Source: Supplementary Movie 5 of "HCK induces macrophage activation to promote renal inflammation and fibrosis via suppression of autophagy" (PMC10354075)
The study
The authors ask what the kinase HCK does in macrophages in kidney inflammation and fibrosis, using knockout mice, inhibitors and cultured macrophages, including assays of polarization, proliferation and migration.

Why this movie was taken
It is one of 12 recordings of mouse bone marrow-derived macrophages embedded in Matrigel: wild type (movies 1-4), HCK knockout (5-8) and treated with the HCK inhibitor dasatinib (9-12). This one is HCK knockout. Live images were taken every 3 min for 10 h; the first 15 were removed. Z stacks (30 µm steps, 1500-2000 µm above the glass) were projected, thresholded and tracked with ImageJ TrackMate. It is a single panel with no fluorescent marker described. Each circle marks one detected cell; coloured lines are movement tracks, and some are already drawn in the first frame. No clock or scale bar is visible in the supplied frames.

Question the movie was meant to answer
How do HCK-knockout macrophages move in a 3D matrix, and how far and how fast, for comparison with the other groups?

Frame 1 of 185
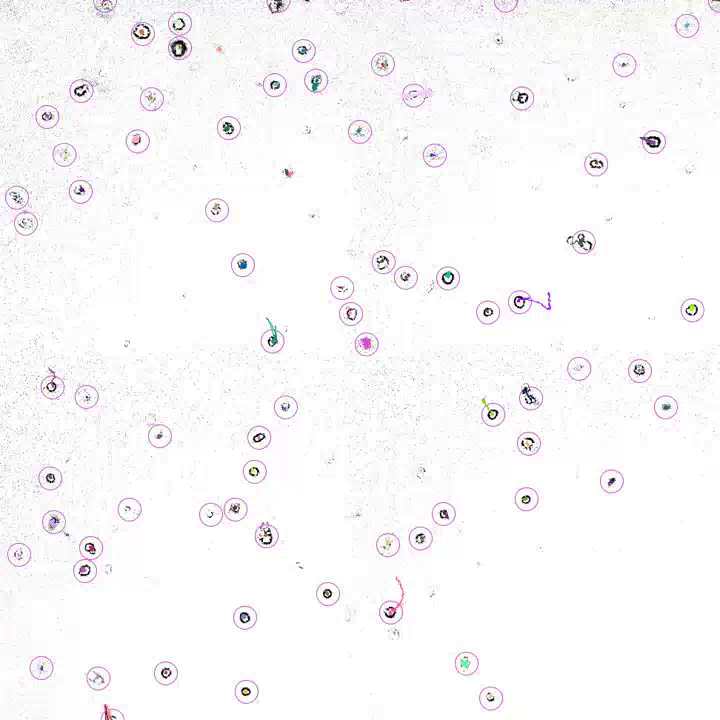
These are bone marrow-derived macrophages lacking HCK, scattered singly or in small groups through Matrigel, a dense, laminin- and collagen IV-rich basement membrane gel. In other work, macrophages cross such gels mainly by mesenchymal migration: they extend actin-rich protrusions, grip the matrix and open a path with proteases. HCK, a Src-family kinase of myeloid cells, acts downstream of integrins to support podosome organization and matrix degradation, and its loss has been reported to impair this mode. Related kinases such as Lyn and Fgr may partly compensate. The recording therefore probes how much 3D movement remains without HCK, though only comparison with wild type can show a deficit.

At the start, most detected macrophages have compact, rounded outlines, and only a few look elongated or irregular, suggesting that few are strongly polarized. Most tracks are small knots within the cell's own outline, as expected of cells that jitter or probe in place. A handful run a few cell diameters, some fairly straight and one sharply bent, so some knockout cells can translocate. Because these paths are already drawn, they may show earlier or whole-movie movement and cannot yet give speed. Projection also hides vertical travel, and faint, broken outlines may be out-of-focus cells or debris.

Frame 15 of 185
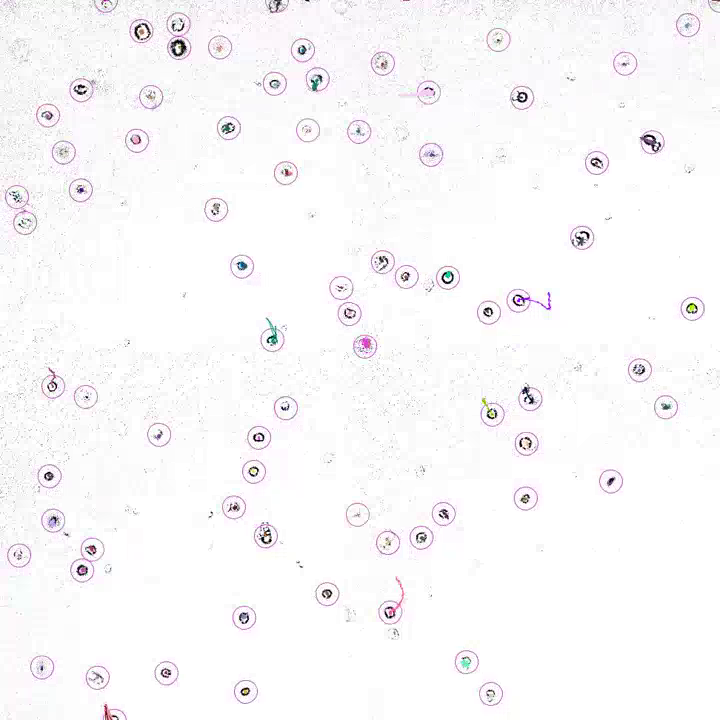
Over these roughly 42 minutes, the knockout macrophages mostly stay where they are. Nearly every cell remains within about its own diameter of its starting point, including those attached to long paths. Those paths have not grown or changed while their cells sit at one end, so they probably show whole-movie travel, most of it still to come, rather than movement already made.

The cells are not inert, however. The lobed cell or small cluster right of centre draws in its side lobe and rearranges into a more compact form without travelling far, while the dark cell above it bulges out a second lobe. This suggests active remodelling of the actin cortex, with protrusions or blebs that do not gain enough traction, or enough space in the gel, to carry the body forward. Movement between dividing or touching cells could look similar.

The exception is a weakly contrasted, ring-shaped body near the top, which glides about two rounded-cell diameters along one line, out, back and out again, through intermediate positions. Its neighbours do not follow, so the gel is not drifting; it may be a macrophage shuttling in a gap or a loosely held body carried passively. Circles that come and go elsewhere mark weak outlines crossing threshold, not arrivals or deaths.

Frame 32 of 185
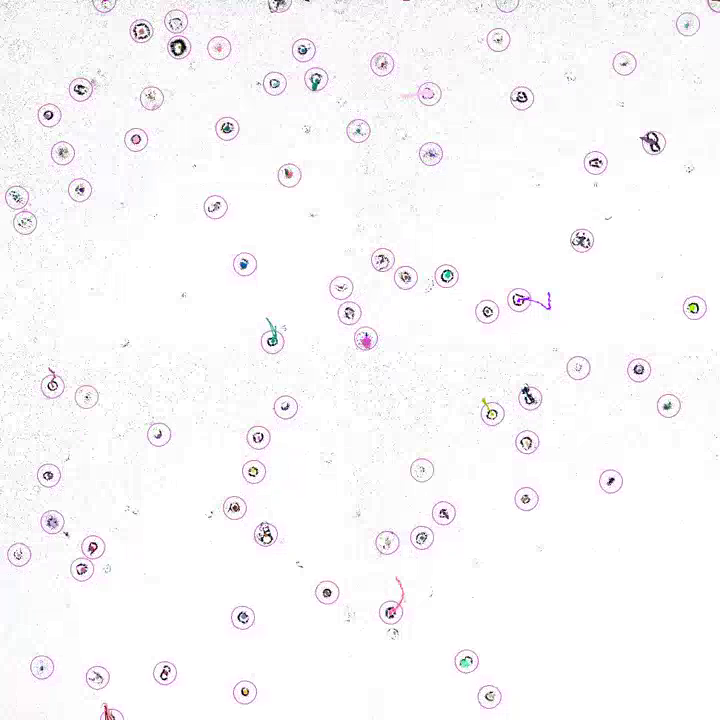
Over these 51 minutes the knockout macrophages still spend their activity on changing shape rather than advancing. The lobed cell right of centre has not settled into a compact form: its outline goes from a curved body through several lobed shapes to separate arcs around the dense knot of its own track, with almost no net displacement. Repeated protrusion and retraction by actomyosin would explain this, probably without lasting traction or a cleared path in the gel. Several touching cells, or one cell tilting through focus, could look similar.

A few cells jitter by a fraction of a diameter in different directions, which argues against drift of the whole gel. The cells attached to long paths still sit at one end, so their main displacement, if those lines span the movie, has yet to begin.

The faint upper body again slides more than two rounded-cell diameters to the far end of its line, stays there for about 12 minutes, and returns within about 9. Retracing one short line suggests confinement to a gap or a tether rather than exploration, and it again gains no net travel. Without wild type, the general immobility cannot be credited to HCK loss.

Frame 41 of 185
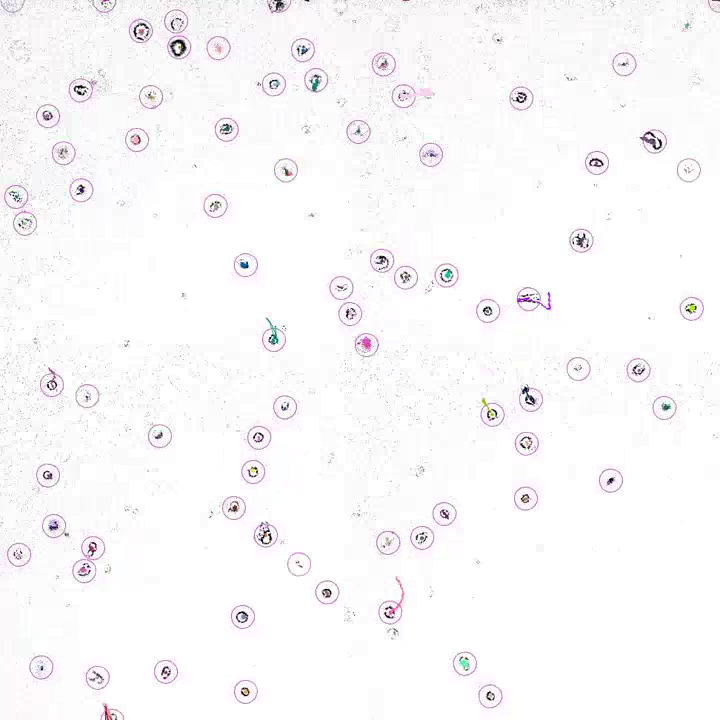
One knockout macrophage has now polarized and begun to advance. The cell just right of centre that sat at the end of a long path stays nearly round for about the first 10 minutes, then stretches along that path, and its detected centre shifts by nearly one rounded-cell diameter. Its front has extended while its rear has hardly cleared the starting site, so much of this shift is elongation, not yet full translocation. Probably an actin-rich leading protrusion has gained integrin grip or found a gap in the gel, with rear contraction still to follow. The move follows a line already drawn, supporting the idea that the tracks show whole-movie travel. Without HCK, then, a cell can still break symmetry in 3D, perhaps using related kinases.

Most neighbours barely move, and the lobed cell keeps changing outline in place. The faint upper body slides more than two diameters to the other end of its line within about 9 minutes, through intermediate positions, so this is real movement, though whether the body crawls or is carried the outline cannot tell.

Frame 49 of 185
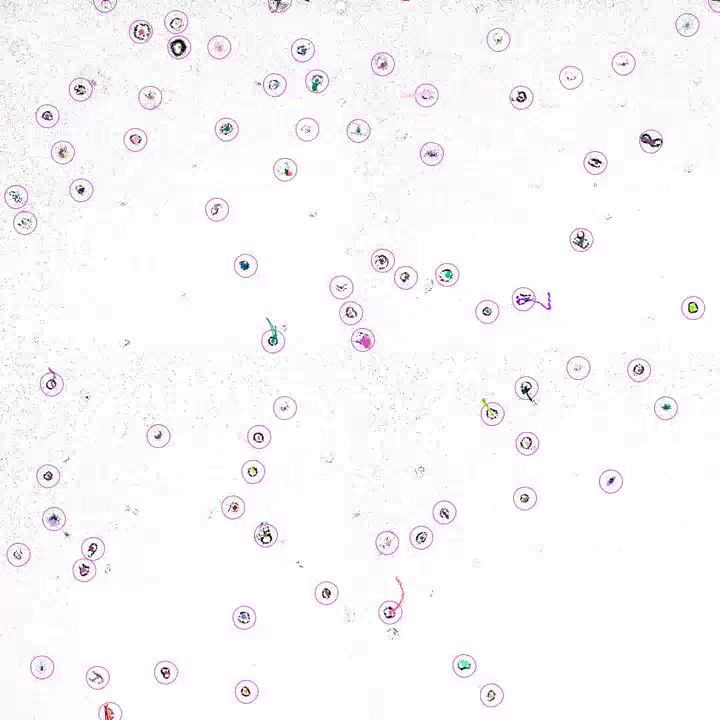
A second knockout macrophage now moves its whole body. The cell directly below the one that stretched earlier sits at one end of its short path, then within about 9 minutes shifts by more than one rounded-cell diameter to the other end, leaving the path behind it. A shift this large and quick, after hours of holding still, fits a grip-and-contract cycle in which the rear is held until actomyosin tension frees it, though squeezing through a gap would look the same. So some cells without HCK can still complete a step.

The cell that stretched in the last interval instead shortens, its centre slipping partway back toward its start, so that protrusion brought little lasting advance. The double-lobed cell at upper right changes form in place, either by protruding or as two touching cells.

The faint upper body glides back along its line by about two and a half diameters in some 12 minutes, through intermediate positions. It could be a weakly contrasted cell shuttling along an existing gap, or something loosely held. Most others stay put.

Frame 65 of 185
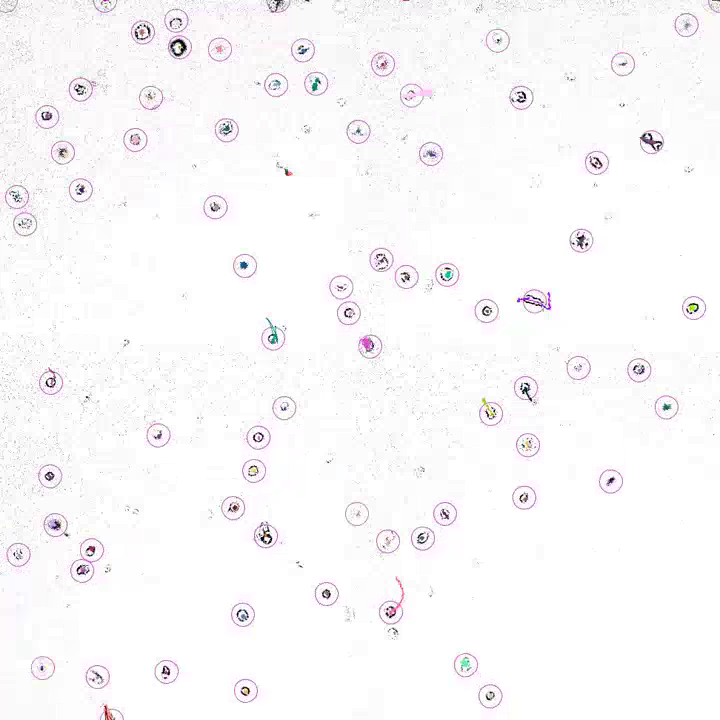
The first knockout macrophage to polarize tries again, and this time gains more ground. Over the first 20 minutes it slips back almost to its starting point, then in the last 15 or so it stretches along the path ahead, its centre advancing by about one rounded-cell diameter and its rear starting to clear the old site. A protrusion has probably found firmer grip or a pre-opened gap, with contraction beginning to haul the rear; whether the advance lasts is still open.

The cell directly below it slides back along its path by most of a diameter about 15 minutes in, then regains the lost ground within the next 15 and holds it. Its step therefore survived a slip, which suggests that a new adhesion, or the space ahead, favoured the far site.

The faint upper body holds still, then sets off again, covering about two diameters in the last 9 minutes.

The lobed and double-lobed cells keep remodelling in place, and most others barely move. These knockout cells can generate force, but rarely turn it into persistent travel.

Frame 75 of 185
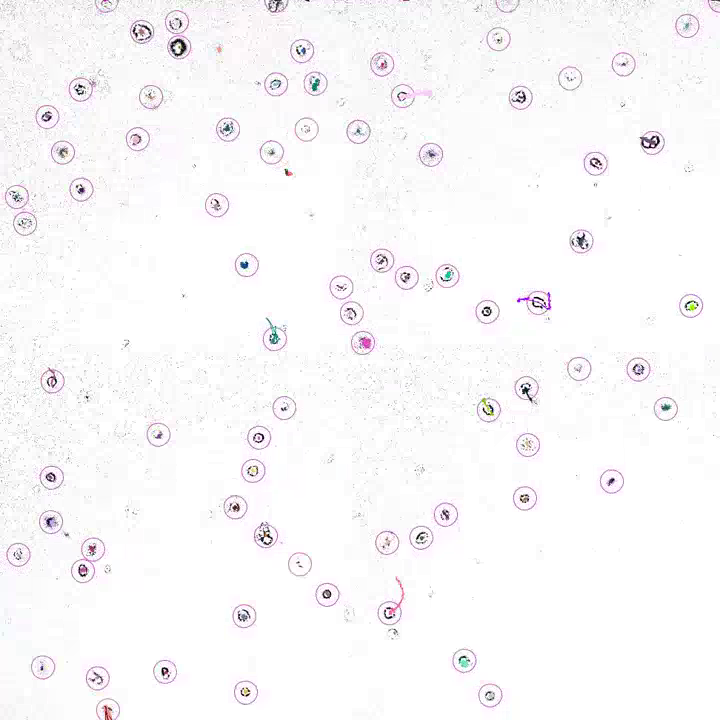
The largest new movement comes from a weakly contrasted body in the upper centre, next to two short drawn tracks. After holding there, it leaves and travels nearly two rounded-cell diameters in the last 20 minutes or so. It is probably a knockout macrophage entering a gap, although an out-of-focus or passively carried body would look similar.

The cell that had stretched along its path holds its spindle shape for most of these 30 minutes, then shortens into an oval, drawing in one end while the other, by the hook in its path, stays put. Actomyosin contraction against unequal grip at the two ends probably explains this; its centre shifts less than half a diameter. The cell directly below it holds its new position, while that cell's left-hand neighbour, until now round, lengthens and edges slightly along its own path.

The faint upper body finishes its slide, crosses back more than two diameters within about 9 minutes, lingers, then returns as fast. Such repeated reversal over one segment favours something loosely held or confined in a gap over directed migration.

The cell beneath the central group wanders a fraction of a diameter within its dense knot of track, and the lobed cell changes outline in place. The double-lobed body at upper right shows two adjoining rings, so touching cells, division or one lobed cell all remain possible.

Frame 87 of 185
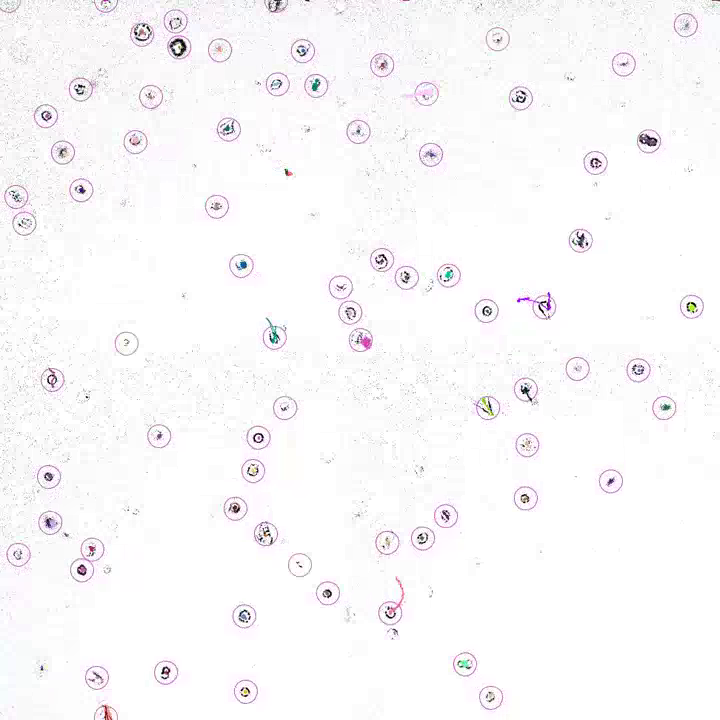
The knockout macrophages still reorganize their shape more than they travel. Over these 36 minutes the first cell to polarize rounds the hook of its path and turns from an oval into a narrow wedge, with a faint process intermittently visible beyond its tapered end and its centre creeping about two-thirds of a rounded-cell diameter. The process is probably an actin-rich protrusion testing the gel, or a retraction fibre left under tension; the faint outline cannot separate these.

The formerly round cell below and to its left becomes a slim wedge and sends a thin side process into the gel, with almost no net advance, so it is polarizing before it travels. The cell between them holds its place. The weak upper-centre body moves on a little and settles. The cell beneath the central group slips off its dense knot of track in the last 6 minutes or so, still a small excursion.

The double-lobed body at upper right repeatedly opens and merges its lobes without separating, favouring a remodelling cell or adhering pair over a completed division.

The faint upper body crosses its line three times, each crossing over two diameters and through intermediate positions, so one body is moving, even though weak specks at the far end are briefly detected together with it.

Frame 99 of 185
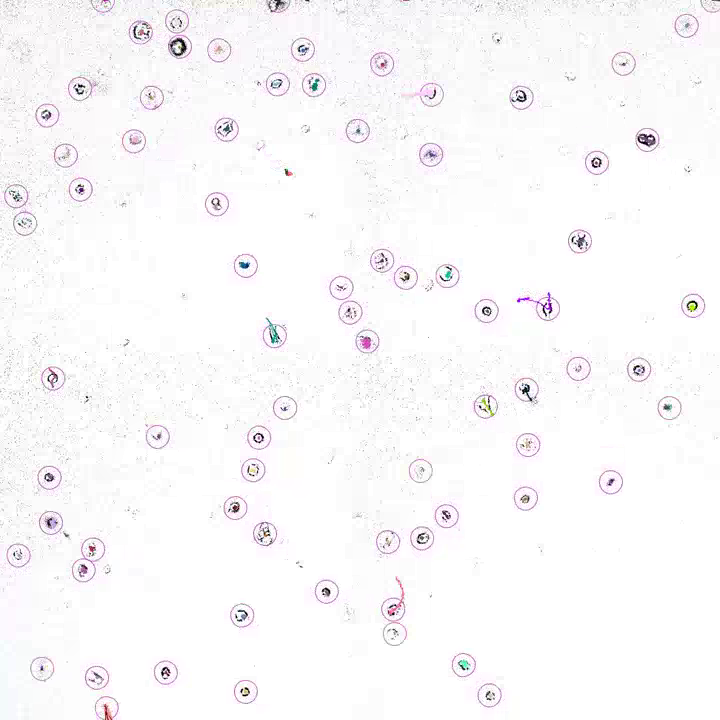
The knockout macrophages again produce movement that reverses instead of accumulating. The macrophage beneath the central group returns to its dense knot of track within about 6 minutes, crosses to its far side, then settles back over it. It is therefore sampling a small territory, probably with short-lived protrusions whose pulls cancel out.

The first cell to polarize loses its tapered wedge and becomes more compact and curved, gaining less than half a rounded-cell diameter. Its process is no longer evident, so that extension probably failed to anchor. The wedge-shaped cell below and to its left keeps its stretched form and side process and creeps a fraction of a diameter, while the cell at the foot of the long curved path edges about half a diameter along it, perhaps an early step.

The faint upper body slides nearly three diameters along its line in roughly 12 minutes and returns as quickly, appearing at intermediate positions both ways with a ring-like outline. One body shuttling in a gap fits this, whether by active crawling or passive displacement.

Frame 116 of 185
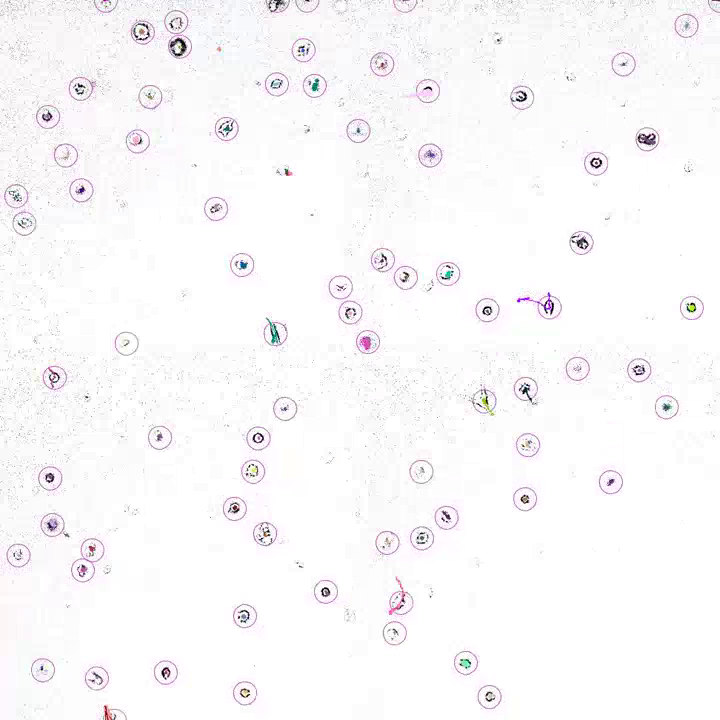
The clearest travel in this interval is a return trip. The weakly contrasted body in the upper centre, which left its place beside two short drawn tracks hours earlier, goes back there, covering about three rounded-cell diameters in some 24 minutes, and stays. It is probably a knockout macrophage re-using a gap it had already passed through, although an out-of-focus or passively carried body would look similar. The tracks at its resting place do not join the two ends of the trip, and its detection comes and goes, so automated tracking may undercount such travel.

The macrophage at the foot of the long curved path now advances nearly one diameter along it, at a fairly even pace, exposing path behind it. This strengthens the case for the early step suspected before.

The wedge-shaped macrophage below the first polarizer pushes out a second long, thin process beside the first and becomes three-pointed, which probably divides its pull between competing fronts. The faint upper body again slides more than two diameters and returns within about 24 minutes.

The double-lobed body opens and merges its lobes without separating, and most other macrophages hold their places, so movement without HCK remains possible but sporadic.

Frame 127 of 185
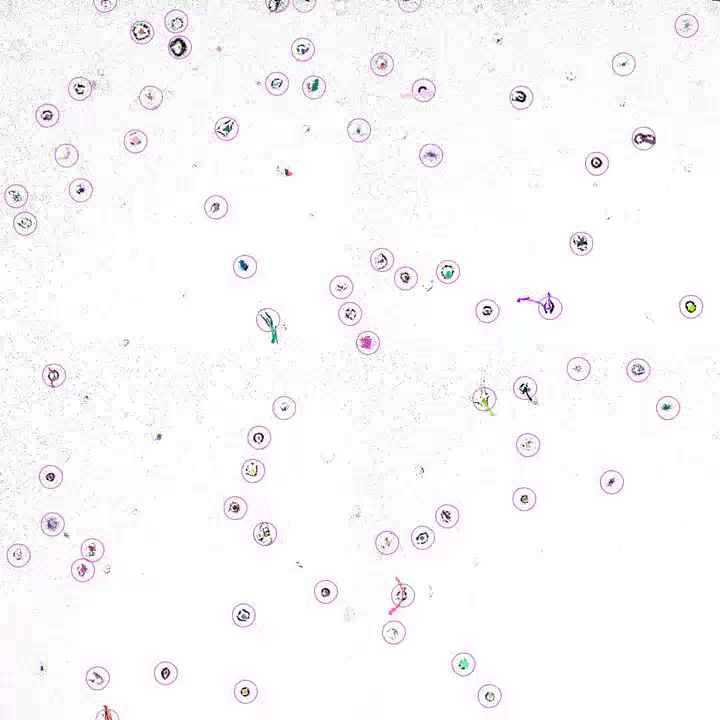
A spindle-shaped knockout macrophage left of the central group now makes the most sustained advance of this interval. It travels lengthwise along its drawn path for about one and a half rounded-cell diameters over about 33 minutes, creeping and then speeding up in the last 6 minutes, without reversing. Because it stays elongated and exposes path behind its rear, its whole body is moving, probably through coordinated front grip and rear contraction in a narrow track. Gliding along a pre-existing gap with little proteolysis would look the same.

The macrophage on the long curved path also gains another three-quarters of a diameter or so, so its earlier advance has persisted. The double-lobed body draws out into a dumbbell, its halves still joined, which could be stretching, a touching pair or late division. The faint upper body barely moves, and the first cell to polarize stays in place. Directional migration over a diameter or more is therefore possible without HCK, but few cells show it.

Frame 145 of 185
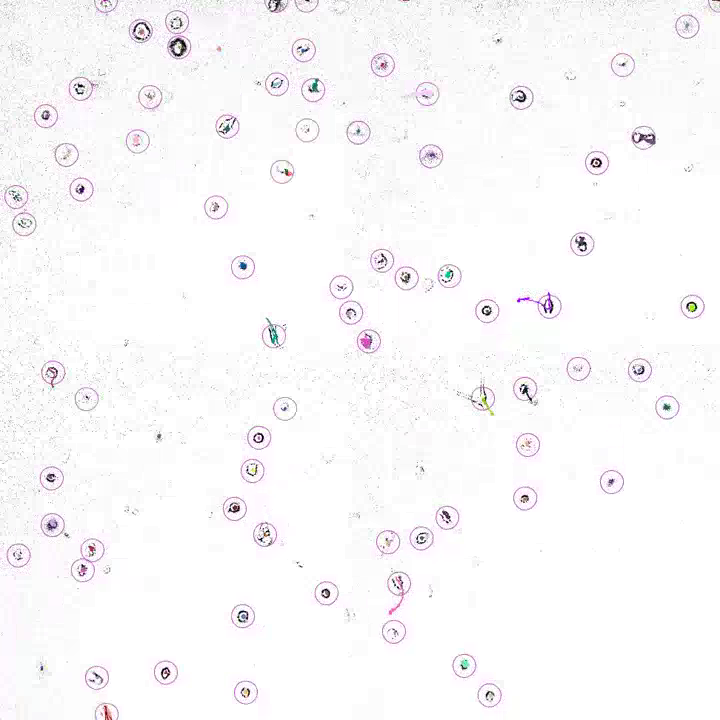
The spindle-shaped knockout macrophage left of the central group gives back all of its gain. It holds near the far end of its path for about 33 minutes, then its body slides back by more than one and a half rounded-cell diameters over the next 20, about a full diameter of that in the last 6. A hold followed by an accelerating return suggests that front adhesion failed under tension, or that the cell repolarized within the same gap.

The macrophage on the long curved path keeps advancing, gaining more than another diameter and nearing the path's upper end, so this cell now shows the farthest travel of the clearly outlined cells. The faint upper body again slides two diameters or more one way, then back over about 18 minutes.

The three-pointed macrophage below the first polarizer keeps its long, thin processes, which change length while its centre hardly moves, as expected if opposing protrusions share the load. The double-lobed body remains a joined dumbbell, which weakens the case for late division. Most others stay in place.

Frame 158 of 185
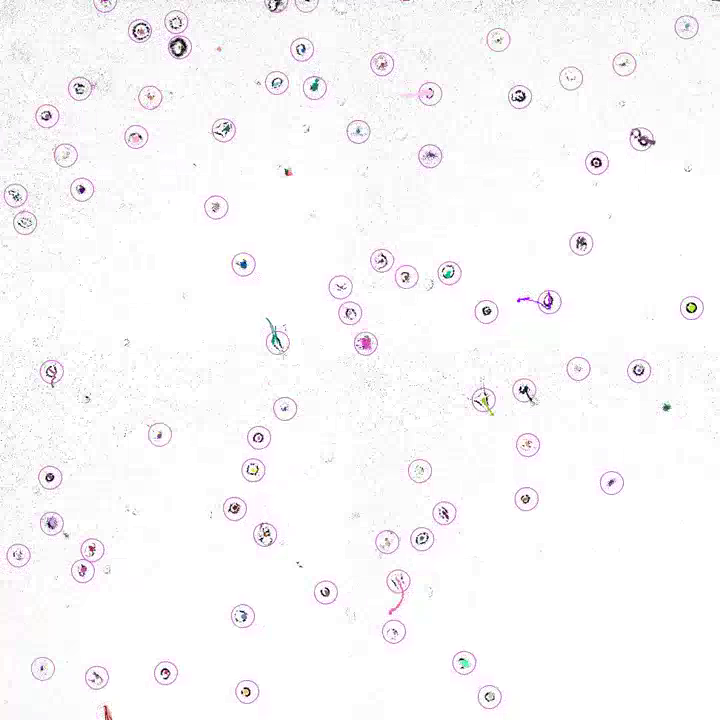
The spindle-shaped macrophage left of the central group has changed from fast return to slow retreat. Over these 39 minutes it creeps back along the same path by roughly three-quarters of a rounded-cell diameter, without the earlier jump, and leaves the opposite stretch of path empty behind it. It stays elongated and aligned with that path, so repolarization within the same gap now seems more likely than simple recoil after lost adhesion, which should have ended quickly.

The macrophage on the long curved path reaches its upper end and turns. It gains about another three-quarters of a diameter in the first 27 minutes, then backs about half a diameter, its peak lying some three and a half diameters from its start. Loss of grip or lack of space ahead could both stop it there.

The first cell to polarize, after long standing still beyond the hook, starts to creep along the last leg of its path. The three-pointed macrophage shortens its long side process within about 10 minutes and then extends it again in part, its centre hardly shifting. The upper-left lobed macrophage sends out a thin process. The double-lobed body shows two rings, still joined. Most other cells stay put.

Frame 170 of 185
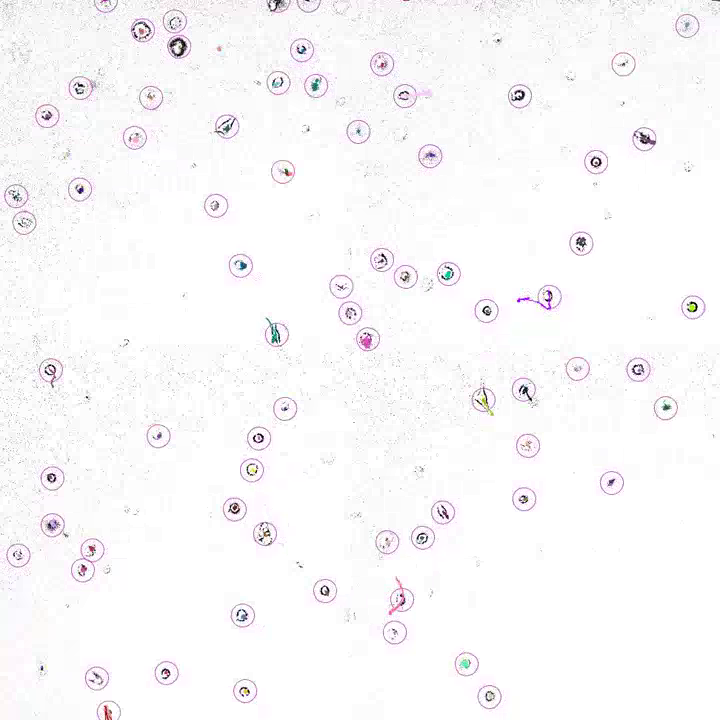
The macrophage on the long curved path now loses much of its advance. It holds near the upper end for about 12 minutes, then backs down the same path by nearly two rounded-cell diameters over the next 24, gathering pace. Such a drawn-out retreat suggests repolarization or rear-directed contraction within an open track rather than sudden recoil, though the outline cannot separate these.

The first cell to polarize does the opposite: it keeps creeping up the last leg of its path, about half a diameter further, so slow persistent travel also occurs without HCK. The spindle-shaped macrophage left of the central group changes direction: its retreat stops and, mostly in the last 9 minutes or so, it moves back up its path by up to three-quarters of a diameter, still aligned with it. Such switching fits a cell whose front and rear compete inside one gap.

The upper-left lobed macrophage is drawn out between two pointed ends with little net displacement, probably probing the gel. The faint upper body crosses more than two diameters within about 15 minutes. The double-lobed body ends compact, its two rings no longer distinct, which further argues against completed division. Most others stay put.

